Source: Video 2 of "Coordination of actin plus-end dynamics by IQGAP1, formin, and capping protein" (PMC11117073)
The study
The authors mix purified proteins on a coated coverslip and use TIRF microscopy to follow how IQGAP1, a large scaffolding protein, affects the assembly of actin filaments. There are no cells in this movie.

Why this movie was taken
It is a close-up of individual filaments from the basic test of IQGAP1. Reactions contain 1 µM actin monomers (rabbit muscle, 20% labelled with Oregon Green). Top panel: no IQGAP1; bottom panel: 75 nM human IQGAP1. Only actin is labelled, shown dark on a white background; IQGAP1 itself is not visible. Arrowheads were added by the authors at the filament end being followed. Filaments are loosely anchored to the surface. Frames are 5 s apart. The panels carry separate clocks: 190 to 380 s (top) and 110 to 300 s (bottom). Scale bar 2 µm.

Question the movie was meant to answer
How does the length of a single actin filament change over time with and without IQGAP1?

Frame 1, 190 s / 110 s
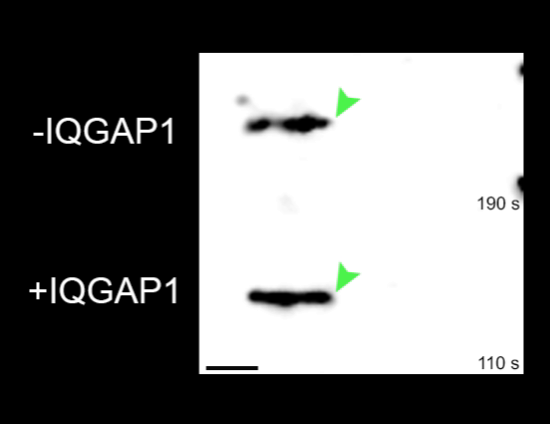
Each panel follows a filament of purified actin, a two-stranded helical polymer that exchanges subunits at both ends. ATP-actin adds much faster at the plus (barbed) end than at the minus end. At 1 µM monomer, above the critical concentration of both ends, published rate constants predict plus-end growth of roughly 10 subunits per second, or about 1.5 µm per minute. Formins, profilin and capping protein are absent, so the upper reaction should report actin's own assembly. The lower one adds 75 nM IQGAP1, which in other work binds filament sides and transiently caps plus ends. A bound cap should appear as a pause in elongation, while slower addition without capping would lower the slope without stops.

Both filaments are already assembled and close to 3 µm long, about 1,200 subunits, so the comparison starts from similar lengths. The marked end is probably the plus end, but only growth can confirm that. The different clocks (190 and 110 s) do not show faster assembly with IQGAP1, because neither nucleation time is known. The control filament's patchy signal probably reflects random incorporation of the 20% labelled actin or segments lifting away from the surface. A single frame cannot show whether either end is growing, paused or capped.

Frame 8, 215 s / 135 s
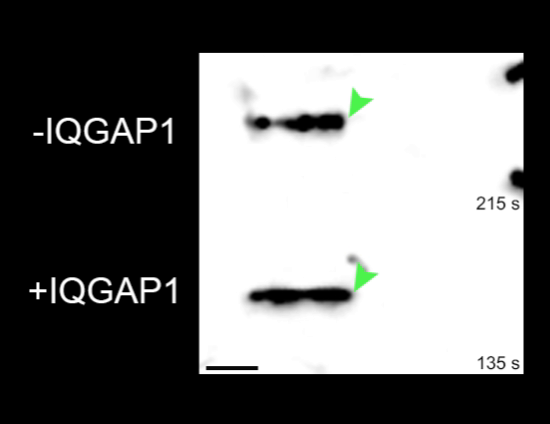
Both filaments are elongating from the marked end, while the opposite end stays almost fixed. This confirms the marked end as the plus end, where ATP-actin adds fastest. Over 25 s the control filament gains roughly 0.6 µm, about 8 subunits per second, and the filament with IQGAP1 gains roughly 0.7 µm, about 11 per second. Both rates are close to that expected for free plus ends at 1 µM actin, and the difference is too small to mean that IQGAP1 speeds growth.

The plus end with IQGAP1 shows no lasting pause, so it was probably uncapped for most of this interval. Any capping must be intermittent, and IQGAP1 on the filament sides, if present, is not visibly slowing addition. Near 130 s this filament's growing end bends sideways, then straightens by 135 s, as expected of a free segment moving thermally beyond its last surface anchor. Its brief lack of forward advance then is therefore not evidence of capping.

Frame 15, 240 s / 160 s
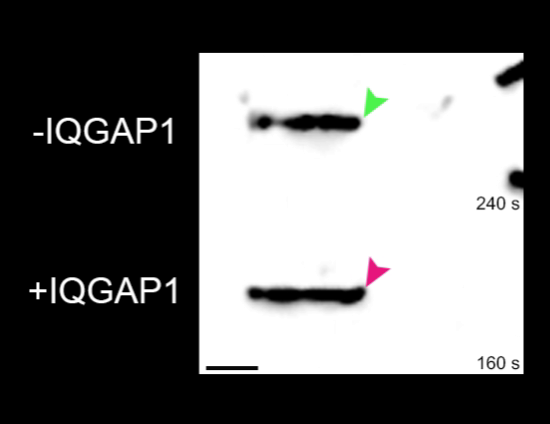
The plus end with IQGAP1 appears to be entering its first pause, while the control keeps growing. The IQGAP1 filament gains about 0.5–0.6 µm, more than half of it by 145 s. It then slows: allowing for its bend at 145 s, it adds only about 0.2 µm by 160 s, roughly half the free-end rate, and from 155 to 160 s its end moves by about the resolution limit. The authors' arrowhead changes at 150 s, presumably to mark a pause, although the visible end is still creeping forward then. The likely cause is an IQGAP1 molecule bound at the plus end and blocking subunit addition, although the protein itself is unseen.

The control is a warning against reading too much into this: its plus end barely advances from 215 to 225 s, then gains about 0.4 µm by 235 s, ending about 0.6 µm longer. That catch-up fits a loosely held tip that bent or lifted out of the thin TIRF illumination, not a cap. For IQGAP1, capping would be supported by a longer stop without such catch-up, followed by growth at the normal rate.

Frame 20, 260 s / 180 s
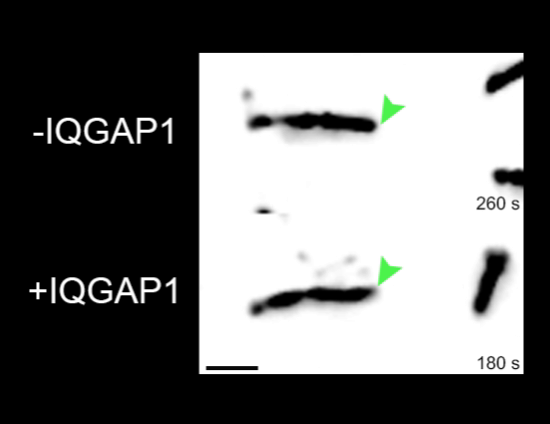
The plus end with IQGAP1 stays paused until about 175 s, then resumes growth by 180 s, while the control elongates throughout. The control gains about 0.6 µm in 20 s, roughly 11 subunits per second. The IQGAP1 filament's tip stays within the resolution limit from 160 to 175 s, a pause of about 20 s including its slow start; the authors mark it from 150 s. This outlasts the control's stall and supports a bound IQGAP1 that has now dissociated, freeing the end for ATP-actin; the authors' arrowhead also changes back. It is not proof, because surface-tethered barbed ends are also known to pause occasionally without a capping protein (PMC4375888).

The restart is not clean: the tip advances about 0.3 µm in 5 s, about twice what a free end should add. Some of that is probably a curved tip straightening or returning to the illuminated layer, so some growth may have been hidden. The minus-end segment also swings sideways at 175 s, and a newly landed neighbouring filament pivots freely, confirming weak anchoring. Continued growth at the normal rate would strengthen the capping interpretation.

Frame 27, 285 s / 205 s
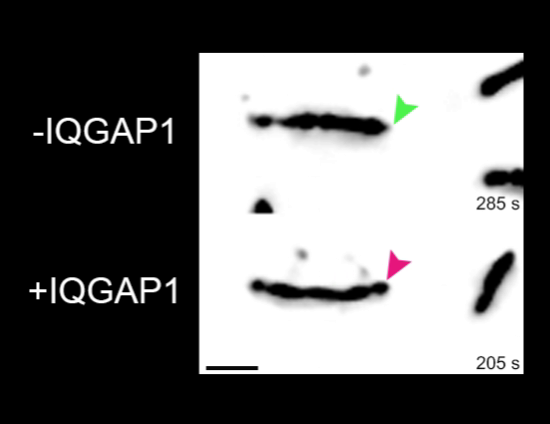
The plus end with IQGAP1 first grows at about the free-end rate, then seems to enter a second pause. From 180 to 190 s the IQGAP1 filament gains about 0.3–0.4 µm, roughly 11–14 subunits per second, at least what a free end should add. This supports the earlier stop as reversible capping rather than permanent damage to the end. Its advance then weakens, and from 200 to 205 s the tip stays in place; the authors' arrowhead has been in its pause state since 195 s. IQGAP1 has probably rebound, but this stop is still too short to exclude tip motion.

The control gains about 0.4 µm in 25 s, averaging only about 6–7 subunits per second, because its tip almost stalls from 270 to 280 s, adding about 0.1 µm without any IQGAP1. Brief slow spells are therefore not specific to IQGAP1. Since the first frame the control has gained about 2.3 µm, against roughly 2.1–2.2 µm with IQGAP1, so one 20 s pause has so far cost little length. The IQGAP1 filament's minus-end segment swings around, blurring at 200 s, which reflects loose anchoring rather than subunit loss.

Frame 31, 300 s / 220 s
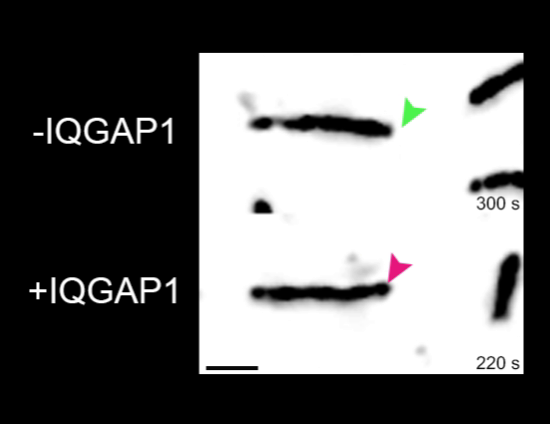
The plus end with IQGAP1 remains stopped, strengthening the case for a second capping event. Its tip stays within the resolution limit from 205 to 220 s, so with the stop beginning near 200 s this pause now matches the first at about 20 s. A free end would have added roughly 0.4 µm over these 15 s. Its pivoting neighbour also fails to lengthen clearly, so IQGAP1 may be capping that filament too, although its motion could hide some growth.

The control again shows why a stop alone is weak evidence: its tip advances about 0.2 µm by 290 s, then barely moves for 10 s without any IQGAP1. Actin depletion is unlikely, because two neighbouring control filaments each extend by about 0.5 µm, close to the free plus-end rate. The tip has probably bent or lifted out of the illuminated layer; the authors' arrowhead, unchanged and now ahead of the visible end, fits that. A rapid catch-up would support it.

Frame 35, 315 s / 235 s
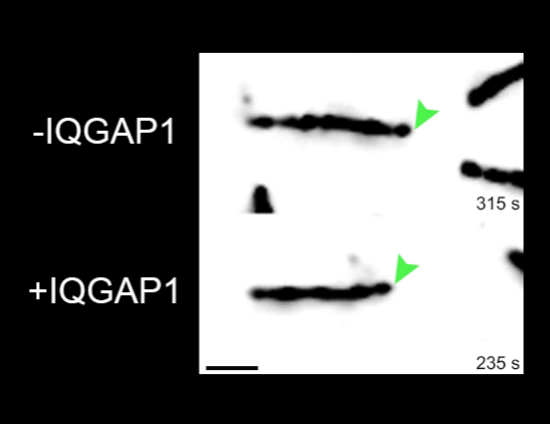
The plus end with IQGAP1 stays stopped, so the second pause now lasts about 30 to 35 s and outlasts the first. Its tip remains within the resolution limit throughout these 15 s, when a free end would have added about 0.4 µm. A longer-lived IQGAP1 cap, or release followed by quick rebinding, could explain this. The authors' arrowhead changes back at 235 s, presumably marking restart, but the advance is still too small to confirm it. The neighbouring filament has swung mostly out of view, so its possible capping cannot be tested.

The control makes the predicted catch-up. Its tip reappears about 0.5 µm ahead by 305 s, first faint and bent, then straightens by 315 s, a total gain of about 0.7 µm. Averaged from 290 s, this is roughly 11 subunits per second, the normal free-end rate, so its earlier stall was probably hidden growth. The IQGAP1 filament shows no such catch-up so far, which favours a real block to subunit addition.

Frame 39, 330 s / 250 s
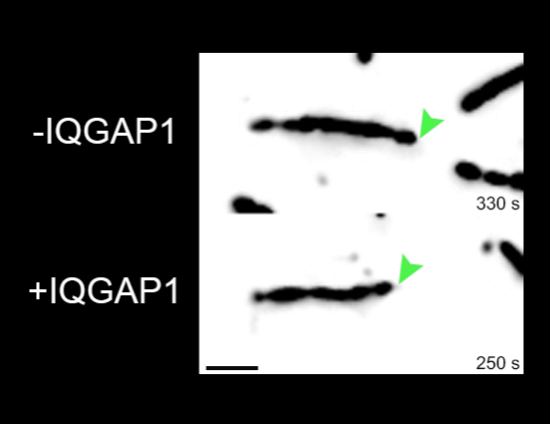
The plus end with IQGAP1 has still not visibly restarted, although the authors' arrowhead has kept its growing state since 235 s. The visible end advances by less than 0.1 µm in 15 s, when a free end should add about 0.4 µm. IQGAP1 may still be capping it, or may have dissociated and rebound. Alternatively, it may have dissociated around 235 s, with new subunits now lying in a tip lifted out of the thin illuminated layer. The arrowhead sits ahead of the visible end at 250 s, and a very faint trace extends a little beyond that end, but this is weak evidence for hidden growth; only a rapid catch-up would support it. The end of the second pause therefore remains uncertain.

The control also advances little until 325 s, then lengthens as its tip bends sideways, gaining only about 0.2–0.3 µm, roughly half the free-end rate, although it contains no IQGAP1. Its two neighbours extend by about 0.25–0.35 µm, so actin is still available for assembly.

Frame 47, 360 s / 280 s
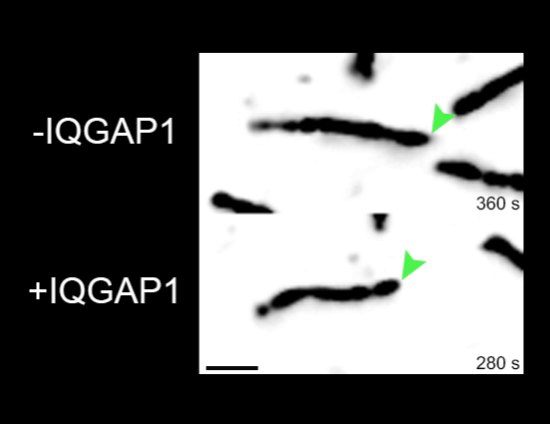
The plus end with IQGAP1 stays stopped until about 265 s, then resumes growth. From 250 to 265 s its tip holds within the resolution limit. It then advances about 0.25 µm by 280 s, roughly 6 subunits per second, below the free-end rate. At 270 s a faint tip briefly shows ahead of the solid end and is gone by 275 s, so part of the restart probably lies in a tip moving in and out of the illuminated layer. The new length lies beyond a pale constriction that stays in place, so this is addition at the plus end rather than sliding.

No rapid catch-up follows the long stop. Free growth since 235 s should have added over 1 µm, so hidden growth cannot explain most of it. More probably IQGAP1 stayed bound, or released and rebound, for about a minute, although the authors' arrowhead implies an earlier restart.

Another filament in the same reaction extends about 0.5 µm meanwhile, suggesting that actin remains available and capping is stochastic for each end. The control gains about 0.5 µm without a clear long stop, while a neighbour adds about 0.7 µm.

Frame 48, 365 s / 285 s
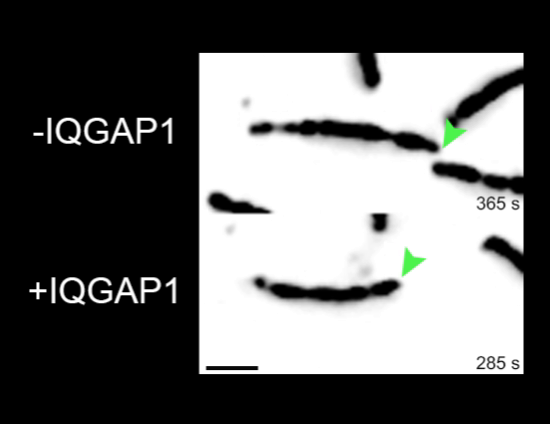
The plus end with IQGAP1 shows no clear advance in this single 5 s step, while the control lengthens by about 0.4 µm. A free end should add only about 0.13 µm in this time, close to the resolution limit. The IQGAP1 filament's tip holds its place, and the segment beyond its fixed constriction lengthens by at most 0.1 µm. It could therefore be growing slowly, lifting slightly or briefly recapped; one still frame cannot separate these, and the authors' arrowhead stays in its growing state.

The control's gain corresponds to roughly 30 subunits per second, too fast for 1 µM actin, so part of it is probably earlier growth in a raised or bent tip coming back into the illuminated layer. The minus-end segment of the IQGAP1 filament swings to the other side by about 1 µm without shortening, which again reflects thermal motion past the last anchor rather than subunit loss.

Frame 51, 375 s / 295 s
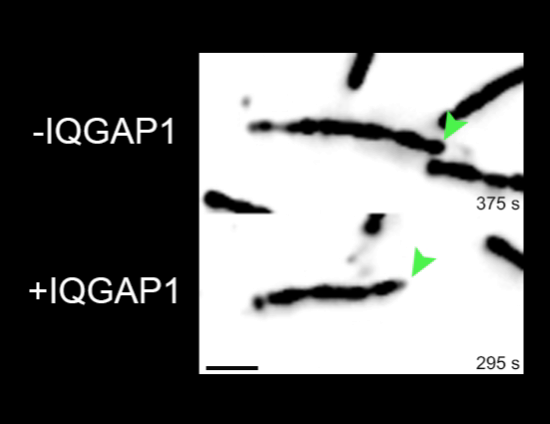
Both plus ends are adding subunits, the control near the free-end rate and the IQGAP1 filament somewhat more slowly, so that end is still able to grow after its long stop. The IQGAP1 tip holds until 290 s, then advances about 0.15–0.2 µm by 295 s, roughly 6 subunits per second over the 10 s. The new end is faint and tapered, so part of this may be a tip returning to the illuminated layer, and some of its length may be undercounted. The delay therefore need not mean another IQGAP1 cap. The control shows the same stall and catch-up, gaining about 0.2 µm, and its neighbours extend similarly, so actin remains available. A filament at the side edge of the IQGAP1 reaction does not visibly extend, but 10 s is too short to call it capped, and another entering from the upper edge does extend.

Since the first frame the control has grown from about 3 to 7.6 µm, averaging about 9 subunits per second, while the IQGAP1 filament has reached about 5.9 µm, averaging about 5. Before the second stop it grew at about the free-end rate between pauses, so intermittent capping probably accounts for most of this deficit. Growth since about 265 s has been slower, however, at roughly half that rate, which could mean brief rebinding, a partly hidden tip or slowed addition.

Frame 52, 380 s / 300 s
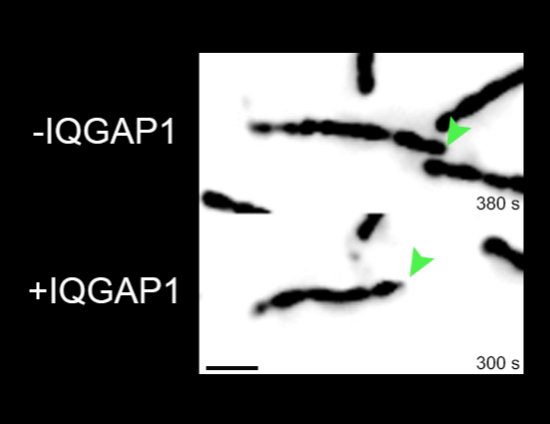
Neither marked plus end visibly lengthens in this last 5 s step, which is too short to separate free growth from a pause. The control's tip moves by less than 0.1 µm. The IQGAP1 filament's faint tip lies slightly further back, by less than 0.1 µm, probably from bending or lifting, since actin at 1 µM should not depolymerise from the plus end. The gap that opens in the control lies where a pale nick has been visible on and off since about 315 s, so it is probably a lifted or weakly labelled stretch, not a cut; both sides stay aligned. The side-edge filament in the IQGAP1 reaction only returns to where its tip lay at 280 s, so it has not measurably grown, while the one entering from the upper edge swings and extends further into view.

Over 190 s the IQGAP1 filament gained about 2.7 µm, against about 4.5 µm for the control. Excluding its roughly 85 s of stops, it averages 8–9 subunits per second: about 11 up to 200 s, but only about 4 after 265 s. The early stop-and-go growth fits transient plus-end capping by IQGAP1 better than uniformly slower addition. The slow final stretch leaves some slower or briefly interrupted addition possible, and one filament with unseen IQGAP1 cannot prove the mechanism.

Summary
Purified ATP-actin adds fastest at a filament's plus end. A molecule occupying that end can block addition, whereas a uniformly slowing factor would lower the rate without stops. Both marked filaments begin about 3 µm long and lengthen at the marked end, identifying it as the plus end.

The control grows over the whole 190–380 s, with brief stalls. Those at 215–225 and 290–300 s are followed by rapid catch-up, probably as a raised or bent tip returns to the TIRF-illuminated layer; slower spells at 270–280 and 315–325 s end in growth at about the usual rate.

With IQGAP1, the filament gains almost as much by 180 s as the control does in the same 70 s, despite a stop at about 155–175 s. It resumes at about the free-end rate, then stops again from about 200 s and gains only about 0.3 µm between 235 and 280 s. The authors' arrowhead implies an earlier restart, at 235 s, than the visible end does (about 265 s). Limited growth follows, at roughly 4 subunits per second to 300 s. Stop and restart fit reversible plus-end capping by IQGAP1, established in other work but unseen here. Tethered barbed ends can also pause occasionally without a capper (PMC4375888), but no control stall here lasts longer than about 10 s.

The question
Partly answered. The control lengthens almost steadily, from about 3.1 to 7.6 µm, or about 9 subunits per second. With IQGAP1, growth alternates with stops, reaching about 5.9 µm at an average of about 5 subunits per second.

The pairs 260/180, 315/235 and 360/280 s show the difference best: the lengths match first, then the control pulls ahead. Omitting about 85 s of stops gives roughly 8–9 subunits per second, close to the control, but choosting stops by eye biases this upward. The arrowhead's shorter pauses would leave about 6–7, so slower growth remains possible, mainly in the last part of the movie. Tip motion and following one filament per condition also limit the conclusion.

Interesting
1. The two IQGAP1 stops differ, about 20 s against 35–65 s. This could reflect random cap lifetimes or rapid rebinding. Confidence is low with two events. Labelled IQGAP1 in two-colour TIRF, at several concentrations, would separate dwell time from rebinding.

2. Plus ends in the IQGAP1 reaction seem to stop independently. The tip of a filament at the side edge advances about 1 µm from 235 to 280 s, while the marked one barely grows. From 280 to 300 s it does not advance, while a filament at the upper edge brings about 0.6 µm more into view. This argues against actin depletion, but confidence is low to moderate, because their other ends are out of view and loosely held filaments can slide or pivot. Tracking many whole filaments and correlating their pauses would test it.

3. Weakly visible stretches lie near where each tip stalled before jumping forward: the control's nick and late gap at its 290–300 s stall, and the IQGAP1 filament's constriction at its first pause. Actin added while a tip is raised may remain poorly anchored, so part of the first IQGAP1 pause could be hidden growth. Confidence is low, since uneven labelling could do this. Denser anchors or deeper illumination would test it.

